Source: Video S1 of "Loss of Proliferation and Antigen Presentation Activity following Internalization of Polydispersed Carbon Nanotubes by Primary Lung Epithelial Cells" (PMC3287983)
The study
The authors isolate primary lung epithelial (PLE) cells from C57BL/6 mice by enzyme digestion of lung tissue and negative selection with magnetic beads (removing leukocytes, erythroid and endothelial cells). They culture these cells, and peritoneal macrophages for comparison, with or without acid-functionalised single-walled carbon nanotubes, and test what the nanotubes do to them.

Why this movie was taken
It is part of the basic description of the PLE cells in culture; the caption mentions no nanotube treatment. Cells were grown in RPMI with 10% FBS in a 35 mm dish. After 3 days in culture the dish was placed on a Nikon Eclipse Ti live-imaging microscope at 37 °C, 5% CO2, and recorded for 12–14 h. Single grey panel that looks like transmitted light; no fluorescent marker is mentioned. No clock or scale bar is visible in the frames supplied, and the frame interval and scale are not given. The paper does not identify the individual cell shapes or small round bright objects in view.

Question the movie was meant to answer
How do these freshly isolated cells behave over about half a day in culture, in shape, position and number?

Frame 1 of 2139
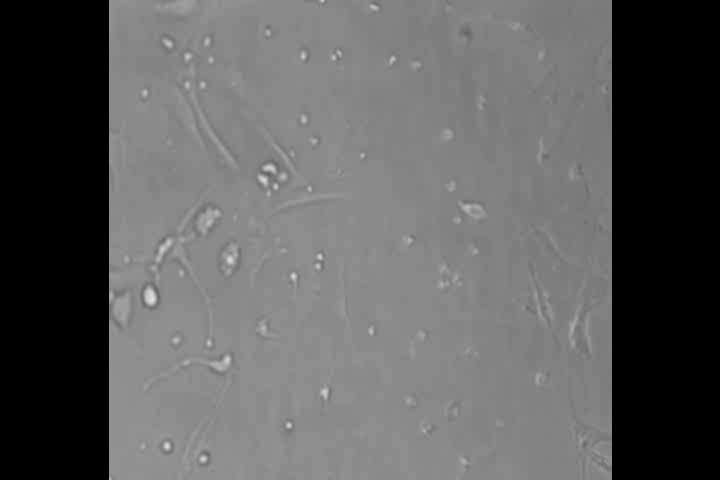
Lung epithelial cells, removed from their basement membrane and neighbours, have had three days to settle on the dish, and the movie asks what they do next. In the intact lung, cuboidal type II cells make surfactant and renew the thin type I cells that exchange gas, all held in a sheet by junctions. In other work, plated type II cells attach through integrins, spread, and over days lose their surfactant granules and drift toward a type I-like state. The selection used here removes leukocytes, erythroid and endothelial cells but not specifically fibroblasts, so some mesenchymal cells may remain.

The culture is sparse and mixed, with no continuous epithelial sheet. Some cells are firmly spread as long, thin spindles, and one sends out a slender branching process, which suggests polarised adhesion and perhaps migration; these could be epithelial cells spreading without neighbours, or fibroblasts. Two compact oval cells are packed with granules, possibly lamellar bodies, though vacuoles or ingested debris would look similar. A smooth, highly refractile cell beside them is rounded up, so it is weakly attached, preparing to divide or dying. The many small bright bodies are probably debris, cell fragments or unspread cells. One still frame cannot show which cells are moving, dividing or dying.

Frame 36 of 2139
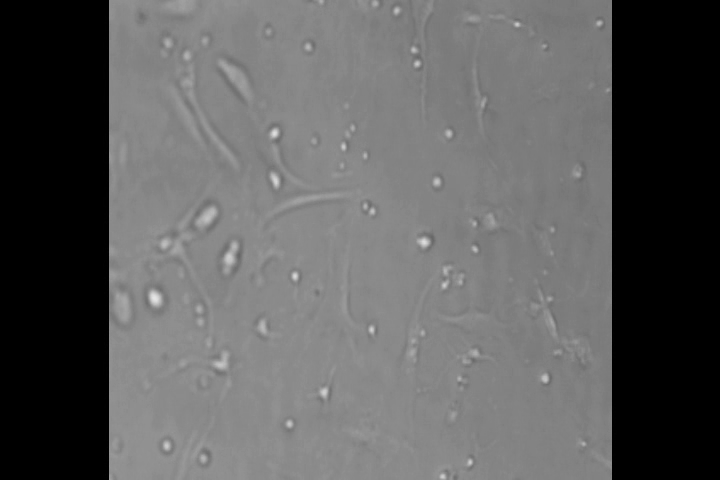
One cell probably divides within minutes while the long spindles beside it in the dish hold their places, probably on stable integrin adhesions pulled by actomyosin. If the frames span the whole recording evenly, this interval lasts about 12–14 minutes. Far from the spindles, a small angular cell tightens into a smooth refractile sphere, pinches into a dumbbell, trails a thin fibre, then shows two lobes that flatten on the spot. That order fits mitotic rounding, cytokinesis and quick re-spreading, but the bodies overlap for a moment, so the count is not certain. The bright round cell nearby is a different, thin cell that lets go and rounds separately.

Beside the anchored spindles, a faint, flat cell body abruptly thickens, consistent with contraction as adhesions let go. The nearby cluster of bright lobes separates into about five bodies of unequal size, which drift apart along a spindle; they are probably small motile or loosely attached cells, since one dividing cell would give two equal ones. Toward the opposite edge, one of two paired spindles collapses into a granular mass, suggesting detachment or death, while its partner stays stretched. The first rounded cell remains undivided.

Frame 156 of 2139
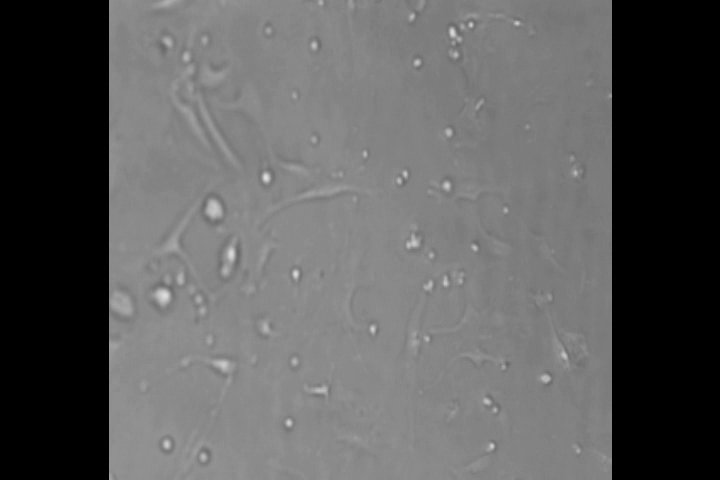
The culture is already proliferating: four cells round up, split in two and re-spread during this interval (about 40–47 minutes if the frames are evenly spaced). Beside the anchored paired spindles, the thickened cell shortens into an oval, becomes two touching bodies, and both flatten within about 8–9 minutes. Across the dish a thin spindle, a broad flat cell and a tailed cell do the same. The broad flat cell is the clearest: it draws in to a smooth sphere, splits into a matched pair, and both halves thin out where they lie. In other work, mitotic cells dismantle focal adhesions but keep retraction fibres (PMC7423972), and daughters re-spread along them into their mother's footprint (PMC7614879), which would explain why these pairs fade into thin cells on the spot.

Flat cell to pair takes about 11–14 minutes here, against about 45 minutes for mitosis in seven human and mouse cell lines (PMC5077699), so the frames may lie further apart in time than assumed.

The branching cell holds its shape while bright bodies on its arm move off, so they were probably separate motile cells. One granular oval cell rounds; the other stays elongated. The collapsed granular mass stays compact beside the surviving spindle, so its fate is open.

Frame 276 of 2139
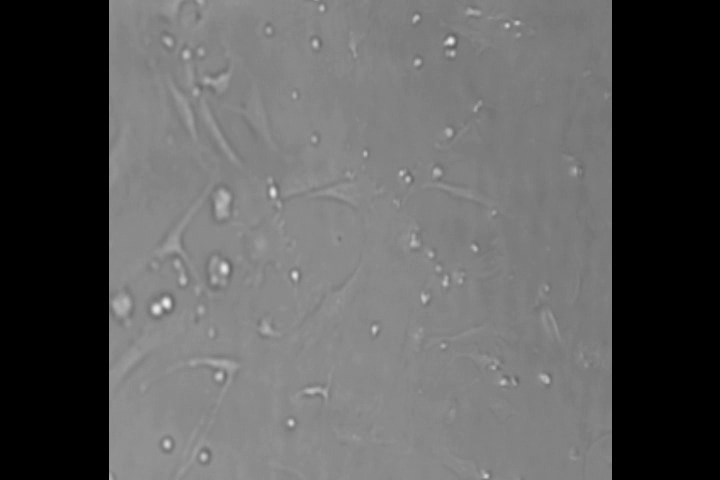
Another cell now appears to divide, this time a compact one. The rounded cell below the branching cell starts lumpy, tightens into a smooth, highly refractile sphere, then resolves into two similar touching bodies. If the frames are evenly spaced, sphere to pair takes about 8–9 minutes. This fits mitotic rounding, when cortical actomyosin and osmotic pressure stiffen the cell, followed by cytokinesis. Unlike the daughters of the flat cells, this pair has not flattened by the end of the interval, so apoptotic fragmentation could still look similar; two daughters that stay alive or re-spread would settle it.

The neighbouring elongated granular cell also rounds, but becomes coarse and vacuole-like around one bright off-centre body, which may be a vacuole, engulfed material or a small cell on top. Beside it, a thin cell spreads a curved lamella that briefly nears it, then withdraws around a faint central body.

The long curved spindle is less fixed than it first looked: it pulls in its tail and broadens at the opposite end, as a cell repolarising or starting to crawl would. Nearby, a narrow crescent-shaped cell spreads into a broad, thin sheet, while the branching cell stays anchored.

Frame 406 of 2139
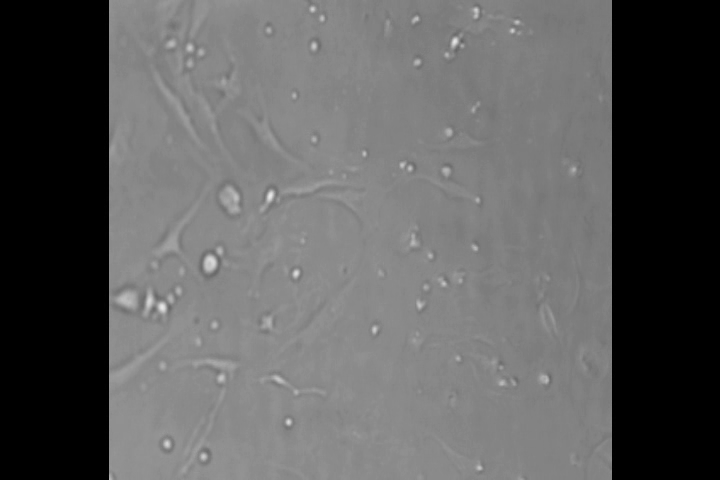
The rounded cell that split now looks more like a true division: its two products stay as touching spheres at first, then become angular and put out short points as they begin to re-attach. If the frames are evenly spaced, this takes part of a 44–51 minute interval. After cytokinesis, cells typically relax cortical tension and rebuild integrin adhesions, which would explain the timing. Blebbing fragments seem less likely, though neither product has fully flattened. The larger rounded cell beside them also becomes angular and broadens.

The coarse granular cell takes the opposite path, shrinking from a vacuole-like mass to a smooth, refractile oval and then nearly a sphere. Mitotic rounding is possible, but so are detachment and early death; a later split or re-spreading would tell. Its granular neighbour stays lumpy.

The thin cell's central body flattens into a sheet, while the sheet beside the paired spindles narrows into a longer spindle. Spreading and elongation therefore continue alongside rounding. The branching cell's main body stays anchored.

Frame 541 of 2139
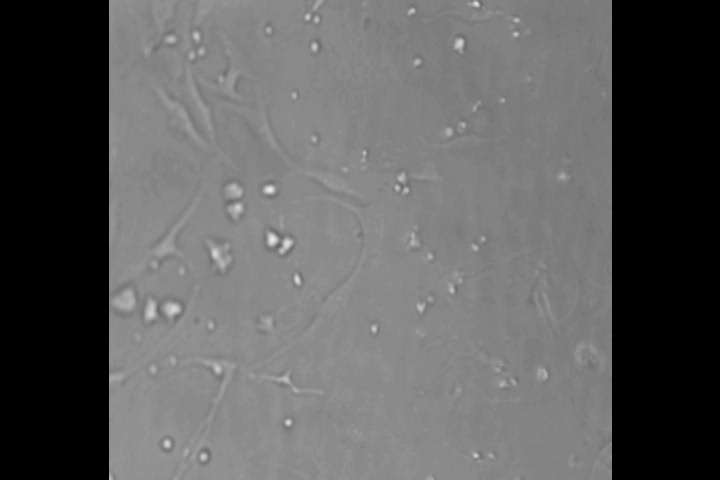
Two more cells divide, so proliferation is a recurring behaviour of this culture. The lumpy oval cell beside the anchored branching cell lengthens, tightens into a smooth refractile sphere, pinches into two bright lobes and ends as two similar touching bodies. Below it, the thin sheet contracts around a short tail, becomes a smooth sphere and then an angular pair, consistent with adhesion disassembly and mitotic rounding before an actomyosin ring cleaves the cell. If the frames are evenly spaced, sheet to pair takes about 12–14 minutes, fast for mitosis, but the smooth sphere and matched halves make violent blebbing unlikely. The earlier pair below the branching cell persists as two distinct, angular bodies, strengthening the case for division there.

The coarse granular cell does not follow that route: its sphere roughens, briefly shows a bright core in a lumpy rim, then becomes ragged without splitting. That rounding was therefore not mitosis, and favours unstable adhesion, blebbing or stress.

Even the long spindles travel: one of the pair slides away from the bright body at its end, and the spindle near the daughters below the branching cell withdraws its body, leaving a thin tail.

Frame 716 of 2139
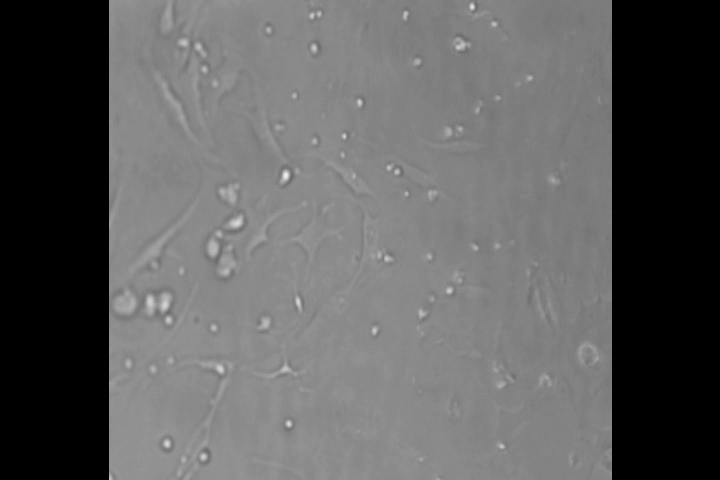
Division and recovery now run side by side. The angular pair formed from the thin sheet flattens almost at once (about 7–8 minutes if frames are evenly spaced), then each cell slowly extends branching arms, one becoming clearly star-shaped. That sequence fits mitotic exit: cortical tension falls, actin drives spreading and new integrin adhesions anchor the arms. Dying fragments would not be expected to do this.

Two further cells divide. On the far side of the culture, a thin, barely visible cell gathers into an oval, splits into two bodies and flattens again within minutes. The coarse granular cell tightens from a lumpy mass into a smooth, refractile sphere, then becomes multilobed and ends as two main bodies with a small bleb-like lobe; re-spreading is still needed to confirm it.

Recovery is uneven. The pair below the branching cell tangles beside a small bright body, parts by about a cell length as one stretches into a spindle shape, then comes back together without flattening. That independent movement favours two living cells over blebbing fragments. The pair beside the branching cell separates, while that cell withdraws its side arms and becomes a simpler spindle, probably repolarising.

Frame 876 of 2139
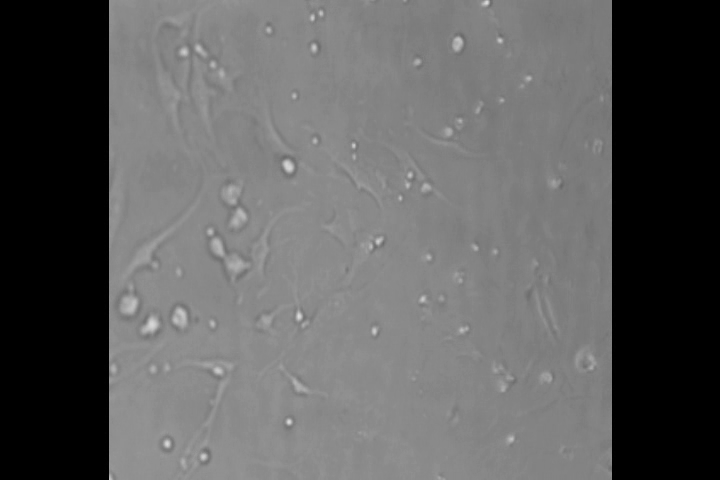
The likely daughter cells now behave as independent crawlers, and recovery after division continues at very different speeds. If the frames are evenly spaced, this interval lasts about 54–63 minutes. The star-shaped daughter draws in its slender arms, spreads a broader, very thin sheet and moves away from its sister, which stays elongated behind a long process. This fits crawling, probably with actin pushing the front while actomyosin retracts other arms.

Among the pair from the coarse granular cell, the lower body stays lumpy for most of the interval, then becomes angular and sends out short points and a thin process. That renewed attachment strengthens the case for division; its partner remains oval beside its small lobe.

The pair below the branching cell separates, briefly reconnects or touches, then ends about a cell diameter apart. Their mobility argues against inert fragments, although neither has flattened. The pair beside the simplified branching cell remains rounded and irregular. Farther right, a small compact cell spreads and extends a process, so re-spreading is not limited to the likely daughters.

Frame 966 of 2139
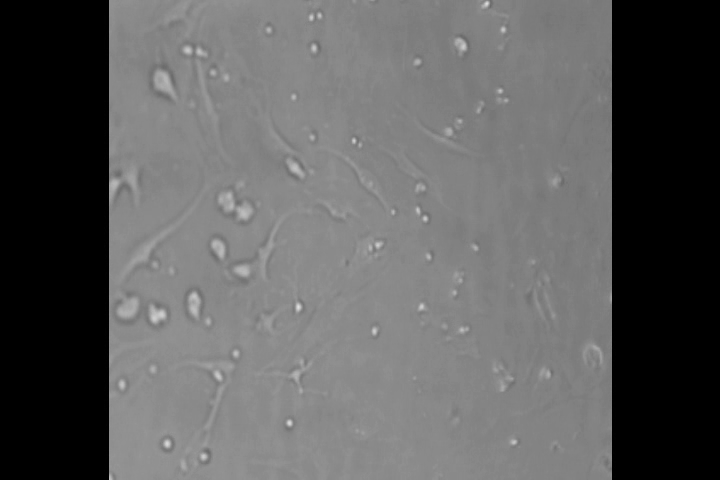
Even long-spread cells can release their grip within minutes. One of the anchored paired spindles stays extended for most of this interval, then contracts abruptly into a thick, tapered body while its partner remains stretched. If frames are evenly spaced, the collapse takes about 5–6 minutes at most of a 30–35 minute interval. Adhesion disassembly with actomyosin contraction would explain it, perhaps as entry into mitosis; two bodies would support that over simple detachment.

At the left edge, a flat cell thickens, rounds into a bright body, then gives two angular bodies joined at a narrow point, which begin to spread. Division is likely, though the edge cuts off part of the cell and hides how complete the sphere was.

The lower daughter of the coarse granular cell loses its points and becomes compact again beside a thin fringe, so its attachment is still unstable. The small lobe beside its sister moves away, so it was probably a separate motile body or a fragment, not an attached bleb. The pair below the branching cell keeps changing outline without flattening.

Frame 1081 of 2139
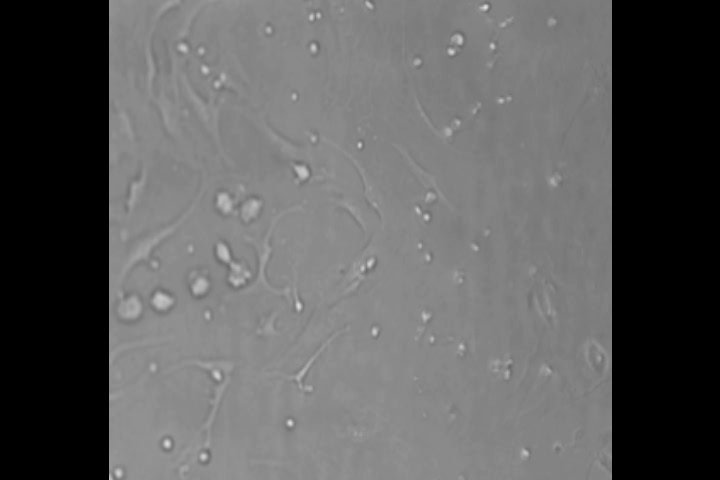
The contracted spindle was probably entering mitosis: it splits into two bright, closely spaced bodies, which soon flatten into thin, elongated cells beside the old partner spindle. If frames are evenly spaced, the pair appears and re-spreads within about 13–15 minutes of a 39–45 minute interval. Re-spreading as separate cells argues against death, and fits cortical relaxation and rapid rebuilding of adhesions after cytokinesis. The speed is unusually fast, and a flat neighbour could be counted among these spindles.

Attachment elsewhere remains unstable. The lower daughter of the coarse granular cell spreads a broad fringe, then pulls it in and becomes lobed beside its sister, joined or touching by a narrow neck. Its adhesions probably do not mature enough to hold the protrusion against actomyosin tension. The elongated sister of the star-shaped daughter keeps its long upper process and sends out a curved lower one toward a small bright body. A separate small star-shaped cell below the cluster trades several arms for one dominant arm, consistent with polarisation. Far from these, a refractile cell rounds, tapers and ends as two unequal bodies; division is unproven.

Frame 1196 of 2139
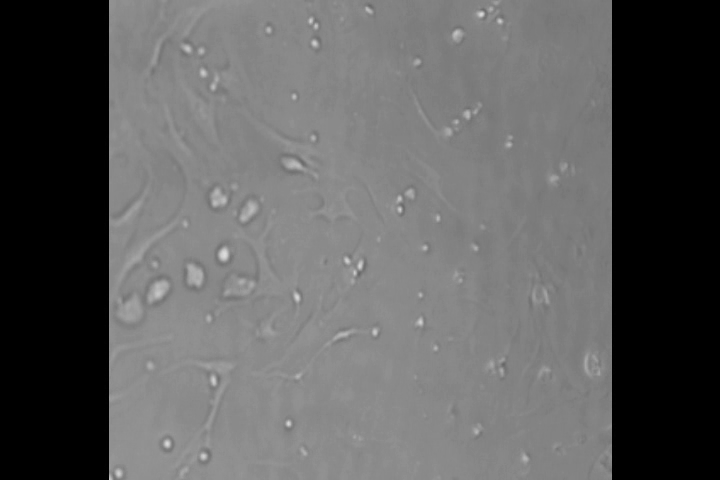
Polarised crawling and repeated attempts to attach dominate this interval; no new division is clear. If the frames are evenly spaced, it lasts about 39–45 minutes. The small star-shaped cell that favoured one arm now shifts its thick body along that arm toward a bright body, leaving a thin tail. This strengthens the case for polarisation, with actomyosin probably hauling the body forward between front and rear adhesions.

The lower daughter of the coarse granular cell smooths its lobes, flattens into a triangular sheet with thin processes, contracts, then broadens again. Its sister separates and tightens into a smooth sphere. Their different states after losing contact suggest that adhesion is regulated cell by cell, although stress in the sister remains possible. A nearby compact cell also stretches, then shortens without flattening.

Both daughters of the thin sheet stay spread and keep changing shape. The elongated one withdraws its long curved upper process and broadens its body, so its anchorage is being remodelled; its sister, by now a narrow flat cell, spreads into a thin, multi-pointed sheet.

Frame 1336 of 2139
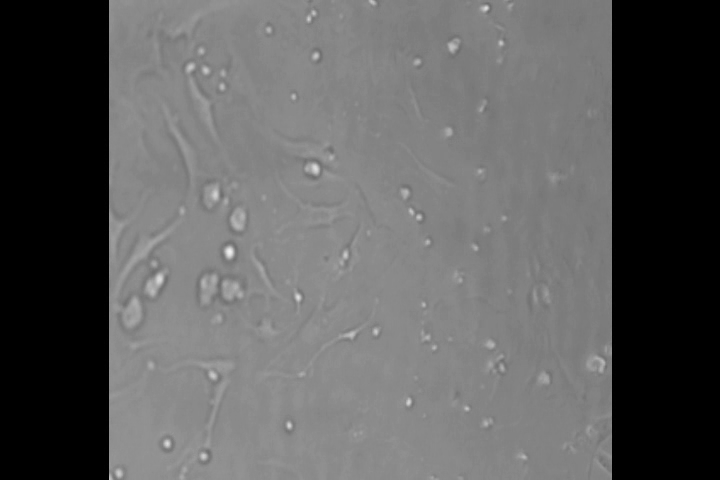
Cells that fail to keep their adhesions stay compact but active, while spread cells keep repolarising; no division is clear. If frames are evenly spaced, this interval lasts about 47–55 minutes. The lower daughter of the coarse granular cell pulls in its fringe and ends as a lumpy body beside a rounded neighbour. Its smooth sister roughens into a wider oval, then tightens again without splitting. That reversal suggests changing cortical tension in a live cell rather than progress through mitosis.

A refractile tailed cell draws its tail in, becomes two-lobed, and returns to one sphere, so the lobes were not daughters. It first moves away from its old tail, then back past its starting place, probably using weak, short-lived adhesions.

The thin cell beside the daughter narrows from a sheet to a spindle, while the multi-pointed sheet lengthens its arms. The polarised star-shaped cell sends a new process past the bright body it had approached, so that body probably was not where its migration would stop.

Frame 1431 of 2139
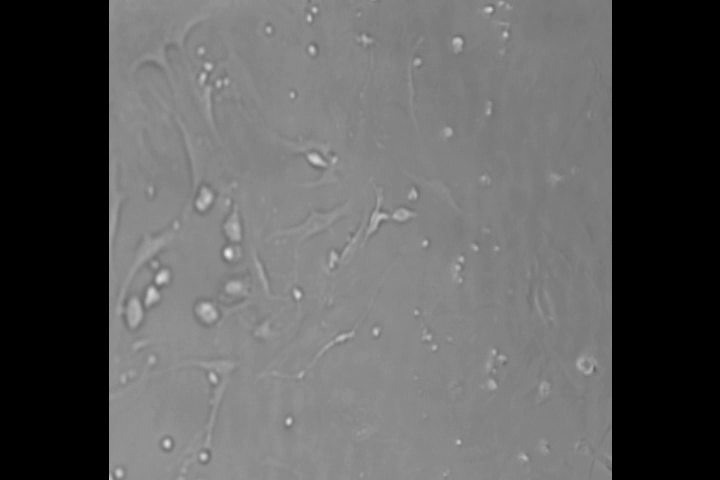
Division resumes after a quiet stretch, now in a second generation. Beside the long spindle at the culture's left edge, a lumpy oval cell tightens into a smooth, highly refractile sphere, pinches into two matched lobes, then separates into two bodies that turn angular. If frames are evenly spaced, sphere to two lobes takes about 7–8 minutes of a 32–37 minute interval, fitting mitotic rounding, actomyosin-ring cleavage and early re-attachment. The dividing cell is itself one of the two products of the first division below the branching cell, which shows that those products were living daughters. The time between the two divisions is about 6.3–7.4 hours on even spacing, short for a mammalian cell cycle, so the real interval may be longer.

In the middle of the culture, a faint flat cell thickens into a triangle, contracts, then gives way to two bodies that touch or stay joined, one already branched. Division is likely, though no smooth sphere is caught.

The compact cells in the cluster diverge again: one beside the thin spindle spreads a broad fringe, its neighbour rounds up and moves away, and another above them tapers into a tail. Their adhesion still seems regulated individually.

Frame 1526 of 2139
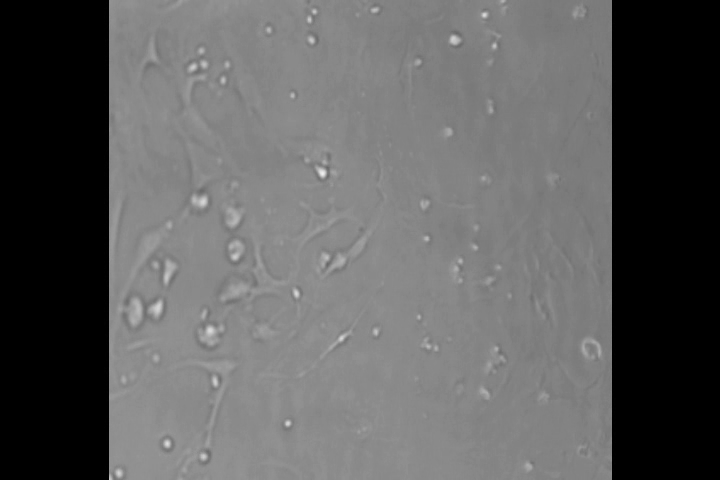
Two further flat cells divide, and earlier likely daughters recover at different speeds. In the middle of the culture, a spindle dotted with small bright bodies contracts into an angular body, becomes a refractile oval, then a bow-tie of two lobes that thin into elongated cells. A compact angular neighbour stays distinct beside them throughout, so the two lobes are new. If frames are evenly spaced, oval to two lobes takes about 3 minutes, unusually fast for mitotic exit. Near the upper cluster of bright bodies, another spindle thickens into a triangle, resolves into two elongated bodies end to end, and flattens.

The earlier middle pair flattens within about 5–6 minutes, consistent with quick re-adhesion. The pair beside the left-edge spindle stays compact: a neck briefly joins them, then disappears, so either cytokinesis was incomplete when they first looked separate, or they touched again.

In the cluster, the thin spindle spreads into a branched cell that meets its neighbour. The lowest rounded cell becomes persistently lobed; blebbing from high cortical tension, membrane ruffling or stress could all look like this.

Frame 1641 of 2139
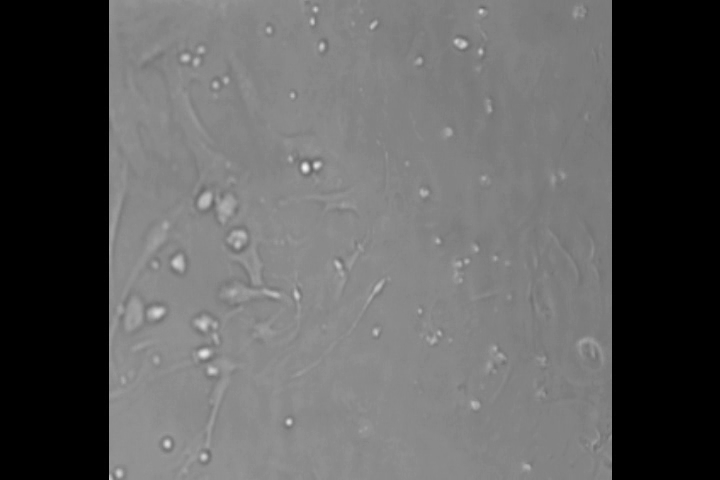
The persistently lobed cell at the bottom of the cluster divides, so lumpiness here can precede mitosis. It tightens into a smooth, highly refractile sphere, lengthens, resolves into two matched lobes, then separates into two bodies that flatten slightly or turn angular. If frames are evenly spaced, sphere to two lobes takes about 9–11 minutes of a 39–45 minute interval. This cell is the other product of the first division below the branching cell; its sister divided earlier beside the left-edge spindle. Both daughters of one compact cell have therefore divided again, this one about 7.5–8.8 hours after its birth on even spacing.

Just above, the granular cell draws into an oval away from its branched neighbour, then stretches a thick process back along that neighbour's base. Its adhesion loss is therefore reversible, and the branched cell stays spread throughout.

Beyond the cluster, the polarised cell that was once small and star-shaped is now a beaded spindle: its thick body travels toward its upper tip, leaving a long tail, as expected if actomyosin hauls the body toward front adhesions. The likely middle daughters thin quickly beside small bright bodies, while the star-shaped daughter above them pulls in arms and elongates sideways. The left-edge pair stays compact.

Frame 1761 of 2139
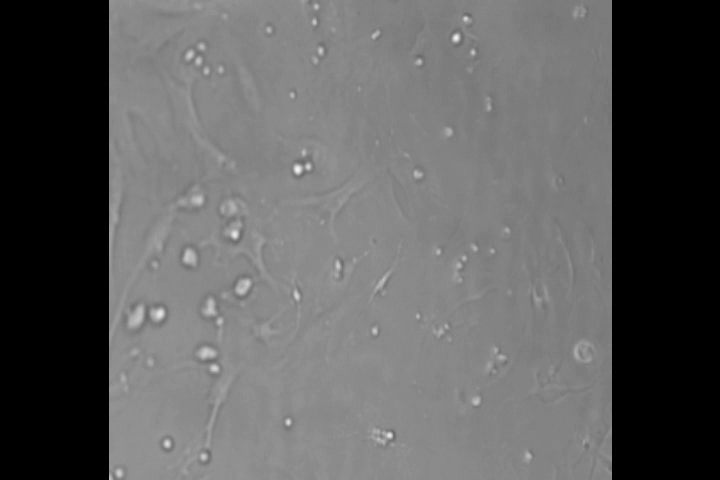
The cells cycle between gripping and letting go, and no new division is clear over this interval (about 40–47 minutes if frames are evenly spaced). The granular cell that reached along its branched neighbour's base first thins, then thickens from the rear, draws in its process and becomes a smooth, refractile oval. Mitotic rounding is possible, but this cell has rounded and re-spread before. The branched neighbour stays flat and extends an arm, so the release is again cell by cell.

Beyond the cluster, the beaded spindle frees its long tail, shortens, then sends a thin process ahead, supporting crawling by rear detachment followed by new protrusion. The star-shaped cell above it widens into a sheet.

At the cluster's top, a smooth oval briefly spreads a ruffled fringe, then gathers again. The two products of the latest likely division remain compact, so re-spreading is still unproven. Far below, a bright, lobed cell with fine radiating fibres appears near a faint patch, probably a flat cell abruptly contracting.

